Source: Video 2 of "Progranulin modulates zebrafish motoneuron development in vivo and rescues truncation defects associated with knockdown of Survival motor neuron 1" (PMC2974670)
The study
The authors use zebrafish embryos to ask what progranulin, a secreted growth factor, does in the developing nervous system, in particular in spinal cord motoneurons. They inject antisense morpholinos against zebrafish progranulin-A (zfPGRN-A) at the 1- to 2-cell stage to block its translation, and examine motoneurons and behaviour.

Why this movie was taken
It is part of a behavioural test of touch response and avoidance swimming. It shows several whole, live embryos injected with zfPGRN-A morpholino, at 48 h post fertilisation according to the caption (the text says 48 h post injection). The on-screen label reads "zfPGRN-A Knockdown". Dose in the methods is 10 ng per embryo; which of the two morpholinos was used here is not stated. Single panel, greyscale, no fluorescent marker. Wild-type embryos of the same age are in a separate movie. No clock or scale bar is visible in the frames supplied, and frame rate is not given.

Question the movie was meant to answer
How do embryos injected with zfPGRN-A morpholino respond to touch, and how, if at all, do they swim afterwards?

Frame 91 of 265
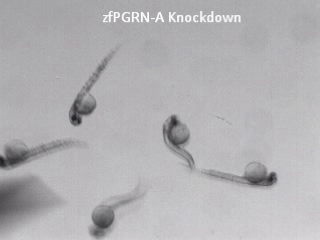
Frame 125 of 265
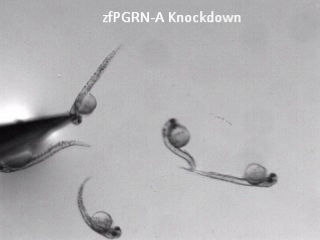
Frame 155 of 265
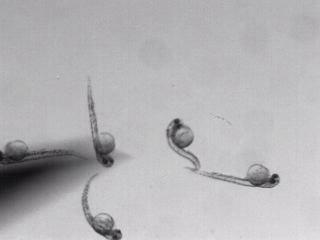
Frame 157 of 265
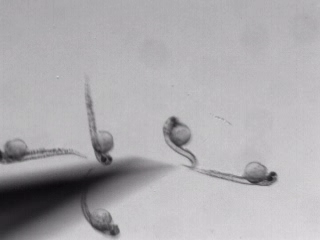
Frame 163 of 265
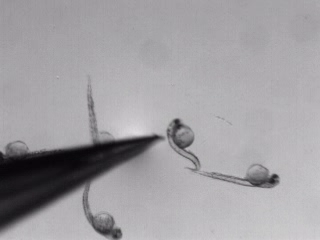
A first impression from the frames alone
Strong trunk bending turns the embryos but gives little forward travel. Three embryos show large tail excursions (81-106, 195-211, 233-249), yet the yolk stays within well under a body length and the main result is reorientation. Muscle can clearly produce force, so the loss lies in converting it to thrust. Forward swimming normally needs alternating bends that pass from head to tail. Synchronous or poorly graded segmental motor output would flail the body without propelling it, and so would weak caudal muscle or caudal innervation. The last embryo is straight at rest, so axis curvature alone cannot be the cause. Yolk drag, rolling and delay remain alternatives.

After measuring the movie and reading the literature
Touched morphants move but barely travel
In one movie, all five zebrafish embryos injected with a progranulin-A morpholino ended less than half a body length from where they were touched, although three or four bent strongly; the source paper already reports this swimming defect and the movie is too slow to show its cause.

What cannot be tested comes first. Images are stored in pairs and blurred, so the order and timing of bends along the body, the heart of the first reader's explanation, are out of reach. Muscle force was not measured either.

What is seen is real. At 48 hpf a touched embryo should bend and swim off. In this movie 5 of 5 morphants end 19-44 px from where they began, under half a body length. The reader's three bend strongly: the bowed one throws its tail to both sides, the S-shaped one folds and the last nearly balls up before resting in a new direction. Two embryos were omitted. The top one bends and moves about 44 px head-first, so some thrust is made. The left one shows only a slow, shallow flexion. 'Strong bending' therefore fits three or four of five, not all.

The controls behave as expected. In wild type, 4 of 4 travel, three out of view at first touch. Embryos rescued with zebrafish mRNA mostly travel, though one mainly turns. With human mRNA, 3 of 5 leave and two stay within the field. The 72 hpf morphant movie is consistent but unclear, and the smn1 movie is mixed. Each condition is one movie.

The inference that the loss lies in turning force into thrust does not follow: bending shows that muscle contracts, not that its power is normal. Sigmoid shapes in one embryo lean weakly against synchronous contraction. Yolk drag alone is unlikely, because rescued embryos with similar yolks travel, but it may contribute. Forceps pushes and dish shake blur the bowed case.

The best account, about 65% and inferred, is weak or immature swimming from combined neuromuscular defect and delay or morpholino toxicity. Truncated motor axons, reduced islet-1 staining, and later reports of short bodies and disorganised receptor clusters fit. Mutants with normal motor axons and swimming raise toxicity. Against pure toxicity, mRNA improves movement; against pure delay, axon stalling persists and these straight morphants are only slightly short.

The source already says that the touch response is kept while swimming is greatly impaired. None of Figures 3-6 plots it, and Table S1 was not supplied. Only distances and bend descriptions are added, so the finding scores low.

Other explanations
1. Synchronous or poorly graded segmental output (reader's idea), about 10%. The required test, a phase lag, cannot be run. Sigmoid tail and opposite-side ghosts in 1 of 5 embryos (bowed), and head-first travel in 1 of 5 (top), lean weakly against it. Not excluded.
2. Selective caudal muscle or caudal innervation weakness, about 10%. Axon truncation gives some support. The tail swings widely in 3 of 5, but might be carried passively. No rostral-caudal comparison possible.
3. Yolk drag or rolling as sole cause, about 7%. Yolk-region diameter 24-25 px in morphants, 22-24 in wild type and 23-24 in most zfPGRN-A-rescued embryos, yet most of those rescued embryos travel. Against this reading: diameter to length is a little higher in straight morphants (0.24-0.27 against 0.22), so drag may contribute; rolling was not measured.
4. Stimulus or dish artefact as sole cause, about 8%. Contact force was not controlled; pushes and dish shake occur. Tail ghosts persist after the tip leaves (bowed 91-103, last 237-243).
Resting curvature as sole cause is unlikely: 3 of 5 (left, top, last) are fairly straight at rest and also travel little.

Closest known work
PMC2974670 (source, opened): nearest; same movie and same split between kept touch response and lost swimming.
PMC5373598 (passages read): same group; impaired touch-evoked swimming after PGRN-A knockdown, short body, AChR and somite defects; for TDP-43 and FUS knockdown it says the flexion on contact is unaltered but swimming is poor. 
PMC4365039 (passages read): grna;grnb mutants swim like wild type at 5 dpf; differs in age and assay.
PMC2954192 (passages searched): independent morpholino study of axon outgrowth; no swim passage found.
PMC8492062 (passages read): normal order of coiling, then touch-evoked swimming at about 27 hpf, with a rostrocaudal wave; no progranulin.
Left as new: only the per-embryo distances and the note that bends are large in some embryos; no mechanism.

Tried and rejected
Phase lag, beat rate and alternation: not measurable. Tracker distances as primary numbers: replaced by rest-frame readings after off-yolk placement. Wild-type path length: rejected after a tracker jump. Bout duration as phenotype: rejected because of renewed forceps contact and dish shake. Yolk drag as sole cause: unlikely, not excluded as contributor. Lengths from touching embryos were not used. The 72 hpf movie was not quantified. Table S1: requested, not supplied.

